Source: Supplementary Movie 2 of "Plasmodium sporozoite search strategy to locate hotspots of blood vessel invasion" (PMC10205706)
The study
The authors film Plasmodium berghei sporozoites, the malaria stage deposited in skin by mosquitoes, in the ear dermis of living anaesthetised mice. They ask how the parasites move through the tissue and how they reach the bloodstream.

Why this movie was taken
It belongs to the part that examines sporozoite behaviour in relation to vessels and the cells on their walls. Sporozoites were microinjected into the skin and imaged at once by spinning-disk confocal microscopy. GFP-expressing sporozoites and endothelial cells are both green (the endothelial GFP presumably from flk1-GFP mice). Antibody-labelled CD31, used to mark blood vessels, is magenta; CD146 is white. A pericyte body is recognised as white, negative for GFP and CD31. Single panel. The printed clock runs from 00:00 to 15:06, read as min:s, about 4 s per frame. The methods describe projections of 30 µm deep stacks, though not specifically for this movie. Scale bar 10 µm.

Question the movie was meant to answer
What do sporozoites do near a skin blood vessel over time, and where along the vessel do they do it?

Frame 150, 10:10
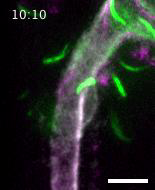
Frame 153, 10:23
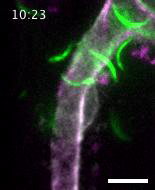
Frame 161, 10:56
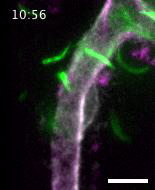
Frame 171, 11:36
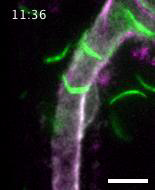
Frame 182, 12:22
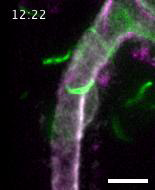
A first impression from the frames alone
Probably the same parasite stalls at nearly the same wall position on successive passes. Seen: a parasite is held as a thick band at the shoulder around 10:02-10:15 and leaves for the opposite wall. One returns with its front at the shoulder by 11:16 and stays almost fixed in an angular bend until about 12:05. Its body then lingers there again at 12:22-12:34. An earlier parasite also held an end near here at 03:49-04:22. Inference: uniform adhesion plus curvature would put pauses anywhere around the circumference, so repeated stalling at one place suggests a local feature such as a groove, a matrix gap, a ligand or a junction being tested. Identity is probable, not proven.

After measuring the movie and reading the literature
Malaria parasite pauses around a vessel before entry
One malaria parasite looping round a skin capillary stopped three times in the last four minutes before it appeared to slip inside, but it touched the same stretch of wall almost as often while moving, so the stops do not show that it was testing one particular spot.

The test this idea most needs came out against it. If a parasite stalls because of a special place on the wall, it should touch that place more when stopped than when moving. It does not, detectably: all 17 stall frames of the main parasite lie within 2.5 um of the pericyte's shoulder, but so do 75% of its 40 moving frames (p = 0.26; for the later entry point, 100% against 82%, p = 0.43). The tests that could rescue it, a three-dimensional dwell map and markers of junctions or matrix, cannot be run on a flattened movie.

What is seen is real behaviour. One sporozoite can be followed as a continuous wall-bound shape from about frame 143 to its appearance in the lumen at 209. It makes three true arrests: 11:24-11:44, 12:22-12:38 and 13:27-13:48. The hold described at 10:02-10:15 is not a clear stop; the bright tip stays while the body shortens and a thin front emerges across the vessel, as when a rod rounds the edge of a tube. The third arrest is about 4 um further along and also has an end on the opposite wall.

Over the whole movie I count six clear arrests by three parasites. Three of six touch within 2.5 um of the entry vertex, all by one animal; none of the three by the other two does. The longest, about 85 s, is on the opposite wall, and the cited 03:49-04:22 hold is 5 um away. Pericyte-side contacts extend over about 10 um, one parasite length. A 10-11 um body on a 6-7 um tube wraps close to half of it, and at random touches the same projected edge three times of three in 17-28% of trials. In Supplementary Movie 1, both coloured parasites stall on both walls.

In favour of a local feature: the parasite is folded in a V at the shoulder at frame 208 and is luminal one frame later, and its three arrests had contacts 0.7-2.5 um from that fold. This is one parasite, with hand-picked coordinates and unknown depth. A weak preference is not excluded.

The source paper already has the behaviour: Fig. 1g-i shows repeated low-motility stretches on the vessel later entered and their distance to entry, and Fig. 4 ties entry to pericytes. Its authors show low motility away from pericytes too. Earlier work describes circling before entry. What remains new is a small description of where around one vessel one parasite paused. The cause of the pauses is untested.

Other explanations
1) A local permissive feature (pericyte edge, junction, matrix gap) repeatedly tested at the shoulder: about 0.1. For: entry seems to go through the shoulder, three arrests touch it. Against: not enriched over moving frames, 0 of 3 arrests by the other two parasites lie there, longest arrest is on the opposite wall, no junction or matrix marker; authors state low motility is not an exclusive marker of pericyte contact and show a cluster away from the nearest pericyte. 2) Mechanical trapping at the vessel bend or beside the magenta object at about (102,75): about 0.07. For: a few um away. Against: arrests occur elsewhere too. Not testable here. 3) Pure projection/focus artefact: about 0.03 for the set; likely a large part of 10:02-10:15; excluded for 168-173 (J3 up to 0.90).

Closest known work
Nearest: PMC10205706 (opened; source), same movie, same behaviour: multiple low-motility stretches before entry (Fig. 1g-i) and pericyte-associated entry. Left over: only a circumferential description of one parasite's three stops, with a negative specificity test. PMC4594146 (opened, passages; Hopp 2015): sporozoites circle dermal vessels extensively and do not enter at once; no repeat-stall map in the passages read. PMC8033530 (opened, passages; Hopp 2021): circling in three Plasmodium species. PMC3448630 (abstract only): neutrophils cross at matrix-poor regions and pericyte gaps; analogy only, other cells.

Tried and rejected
Strict single-spot reading: rejected, contacts spread ~10 um and both walls. My own first leaning, that closeness of the three arrests to the entry vertex favours a permissive patch: dropped after a check showed moving frames touch it almost as often. All-artefact reading: rejected by frames 168-173. Masks in checks were contaminated by the moving magenta object; occupancy maps in a check share this and give no numbers; replaced in a check. Skeleton lengths from merged or foreshortened shapes and the scale-bar readout in a check (wrong axis) ignored; bar read as ~41 px by eye. Cannot be run: 3-D dwell map, leading-end polarity, comparison with junctions or basement membrane, multi-parasite dwell v entry statistics (raw stacks and markers absent). Single-frame contact fractions are autocorrelated, hence the circular-shift null; the vertex was picked by hand.

